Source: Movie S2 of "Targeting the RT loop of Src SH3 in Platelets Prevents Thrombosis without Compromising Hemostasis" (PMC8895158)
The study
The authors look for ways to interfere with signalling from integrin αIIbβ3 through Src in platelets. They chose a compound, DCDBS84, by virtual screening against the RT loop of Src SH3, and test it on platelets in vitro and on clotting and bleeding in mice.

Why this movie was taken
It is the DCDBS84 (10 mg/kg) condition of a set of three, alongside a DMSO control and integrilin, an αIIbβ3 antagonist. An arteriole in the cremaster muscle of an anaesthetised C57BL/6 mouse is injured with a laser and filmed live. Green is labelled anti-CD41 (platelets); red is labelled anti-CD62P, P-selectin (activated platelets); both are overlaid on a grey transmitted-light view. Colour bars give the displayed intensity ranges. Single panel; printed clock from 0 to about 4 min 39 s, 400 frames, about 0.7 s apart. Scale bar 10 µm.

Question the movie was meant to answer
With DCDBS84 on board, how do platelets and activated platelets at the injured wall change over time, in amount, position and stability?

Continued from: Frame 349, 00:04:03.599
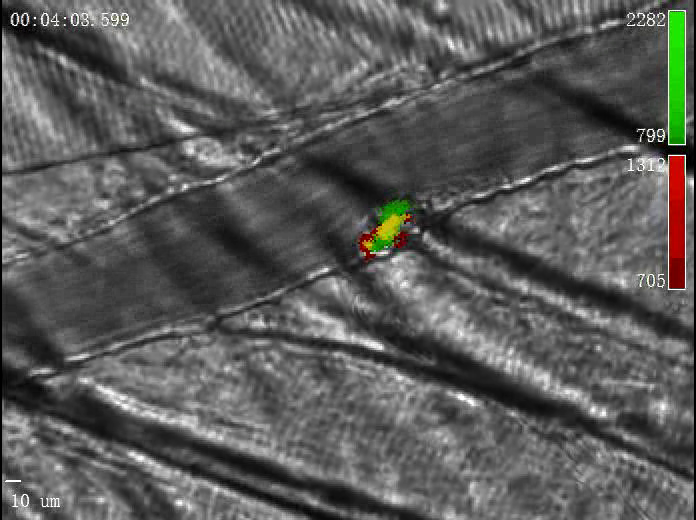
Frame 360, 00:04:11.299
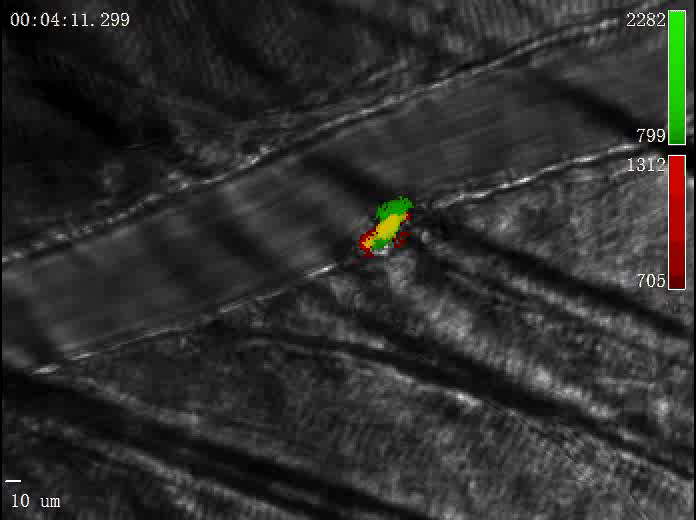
The thrombus is steady: its remaining platelets stay bound at the injury, with no resolvable recruitment or shedding over nearly 8 s. The CD41-positive body keeps about the same length and height, its CD62P-negative crown is only slightly broader at the end, and no streamer or clump leaves. The drop at 235 s was therefore not the start of collapse, and bonds within the small core are holding with DCDBS84 present.

CD62P persists through the core, and its central zone again runs almost continuously into the upstream wall spot, while the downstream spot is a little patchier. Continued degranulation of resident platelets could reconnect them, but total CD62P-positive area does not rise, so this is within flicker and I would not count it as new activation. The transmitted light dims abruptly in the last frame without changing either marker, so that dimming alone does not alter the platelet reading.

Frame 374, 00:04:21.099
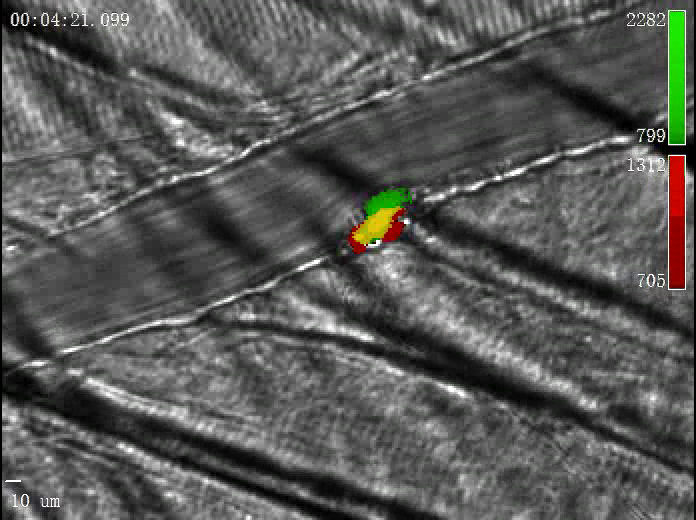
The thrombus is still holding, and its degranulated core remains attached at the injury. For nearly 8 s its CD41-positive body and CD62P-positive centre barely change. Both markers then almost vanish at about 260 s and are back by 261 s at the same site, with the same CD62P-negative crown over a CD62P-positive base. Platelets could not detach, return, degranulate and rebuild that arrangement in under 2 s, so this is a brief signal dropout as the tissue shifts and illumination and focus change, not embolisation.

With the tissue sharp again, CD41 and CD62P each cover about 40% more area than before, and CD62P forms a nearly continuous zone reaching both wall spots. These gains appear together and with the refocus, so they are not evidence of recruitment or new α-granule release. They support reading much of the joint drop at 235 s as lost signal rather than lost platelets. With DCDBS84 present, the small core still resists the flow streaking past it, while activated endothelium may contribute to the CD62P beyond the CD41 edge.

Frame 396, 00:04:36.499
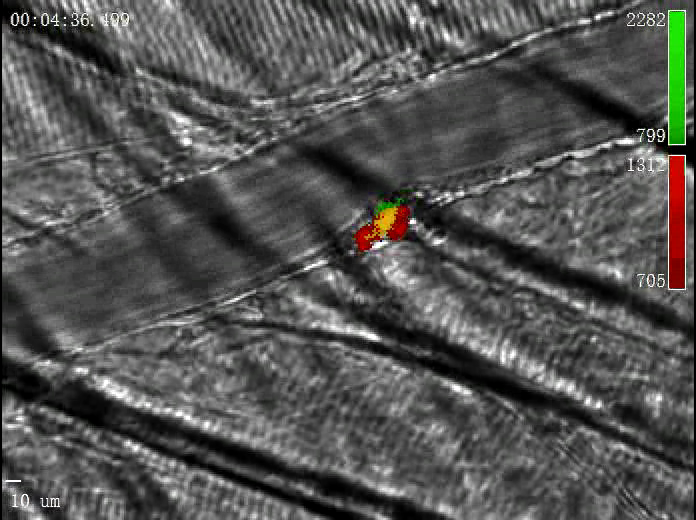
The thrombus is probably intact throughout this interval, with its CD62P-negative crown still over the degranulated base, although CD41 signal twice falls away. CD41-positive area halves at 262.5 s and stays low until 264.6 s, when CD62P is already at full extent; the crown is back at 265.3 s in the same place. Platelets could not leave and return so quickly, so this was lost signal. From 266 to 275 s the layered body is nearly steady, thinning by about a tenth in both markers, with no visible recruitment or streamer.

In the last 1.4 s CD41-positive area falls by about half, mostly in the final frame, and CD41 dims even over the CD62P-positive centre, while CD62P persists and its two wall-side spots stand clear of the CD41 edge. The same pattern, weak CD41 over persistent CD62P, reversed within a second at 265 s, and no departing clump is seen, so another dropout is likelier than stripping of the shell. Real loss cannot be excluded from this frame alone. Endothelial P-selectin may sustain some of the wall signal. With DCDBS84 present, the retained remnant is small and leaves most of the lumen open; only the controls can attribute that to the drug.

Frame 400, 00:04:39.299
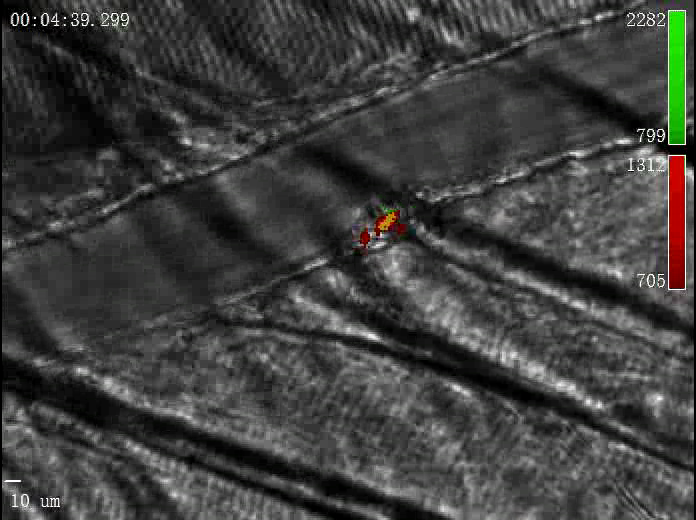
The thrombus is probably still in place with both its layers, although the last frame shows only a few specks of each marker at the injury. CD41 vanishes and CD62P nearly does at about 277 s. By 278 s the CD62P-negative crown is back over the degranulated base, with CD41 at the extent it had at 275 s, and then both markers fade again as the transmitted light dims and the focus shifts. Platelets could not leave and rebuild this arrangement within a second, so the swings are signal dropout.

Whether any platelets left in the final 1.4 s cannot be told. The last clear view, at 278 s, shows a small remnant anchored at the injury and an open lumen. In this vessel, with DCDBS84 present, platelets were captured, grew into a large but unstable mass, and degranulated mainly near the wall. Shell loss outpaced recruitment, which fits weakened αIIbβ3-Src signalling, but normal turnover remains possible without the DMSO comparison.

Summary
Laser injury exposes a signal that normally quiet arteriolar endothelium hides. Platelets are captured and bind one another, mainly through αIIbβ3 and fibrinogen, while shear pulls on the growing mass. In this vessel, with DCDBS84 present, a wall-bound CD41-positive cluster grew from about 30 µm to a dome spanning roughly 70% of the lumen by about 50 s (lengths follow the printed bar, which may overstate them about twofold). Its shell then cycled: platelets stretched downstream and frayed away by 69 s, a second growth phase peaked near 88 s, and the mass halved by 102 s. Whole clumps of CD62P-negative shell tore off at 106 and 139 s, and a streamer at 158 s, leaving a compact body from about 160 s.

CD62P followed accumulation. It crossed threshold at about 78 s at two wall-side spots, appeared in the interior from 135 s, and was continuous there by about 205 s. Degranulation therefore spread within a shrinking thrombus, probably driven by thrombin and ADP retained near the wall. The base stayed anchored throughout. Joint one-frame drops in the markers at 162 and 235 s, and the swings after 260 s, are mostly lost signal rather than lost platelets.

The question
With DCDBS84, platelets accumulate quickly, peak twice (about 50 and 88 s), then decline to a remnant with about 14% of the peak CD41-positive area at the last clear view (278 s; the final frame overstates loss). Position is stable: the base stays at the injury while the downstream shell is repeatedly lost (compare 0, 69, 139 and 208 s). CD62P-positive platelets appear late, first at the wall and then in the core (153 and 208 s), and remain as the CD62P-negative shell thins.

The companion movies suggest what differs. In the DMSO vessel the thrombus peaks at about 72-83 s, keeps some 63% of that area to the end, and sheds only small flecks and tips; CD62P starts at a similar time (about 78-84 s) beside the wall and spreads through a retained core. With integrilin, scattered flecks along the wall are seen only early and no thrombus forms. So the DCDBS84 vessel lies between them: capture and α-granule release proceed, but the shell is not kept, as weaker αIIbβ3-Src signalling could predict. This is one vessel per condition, with different calibres, display thresholds and scale bars, so neither absolute sizes nor CD62P amounts can be compared, and a drug effect needs replicates.

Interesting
1. Shell loss is episodic, with platelets drawn into a downstream streamer or knob before it parts (57-69, 106, 139 and 158 s); no comparable clump leaves in the DMSO movie. Drag may need to exceed a cohesion limit that weak αIIbβ3-Src signalling lowers. I am confident of the cycles, not of the cause. Test: count shedding events against shear in DMSO, DCDBS84 and Src-binding-deficient β3 mice.

2. CD62P starts at two wall sites 25-30 µm apart, and later signal extends past the CD41 edge. These may be the injury's margins, with activated endothelium contributing. The pattern is clear; its cellular source is uncertain. Test: an endothelial marker, confocal sections, and P-selectin lost from platelets only.

3. CD62P expands from about 165 to 205 s while CD41 does not, suggesting that resident platelets degranulate without recruitment and that granule release outlasts growth. Confidence is moderate, because slow antibody entry could mimic it. Test: vary antibody timing, add a fibrin or thrombin sensor, and give hirudin or a P2Y12 blocker after growth stops.

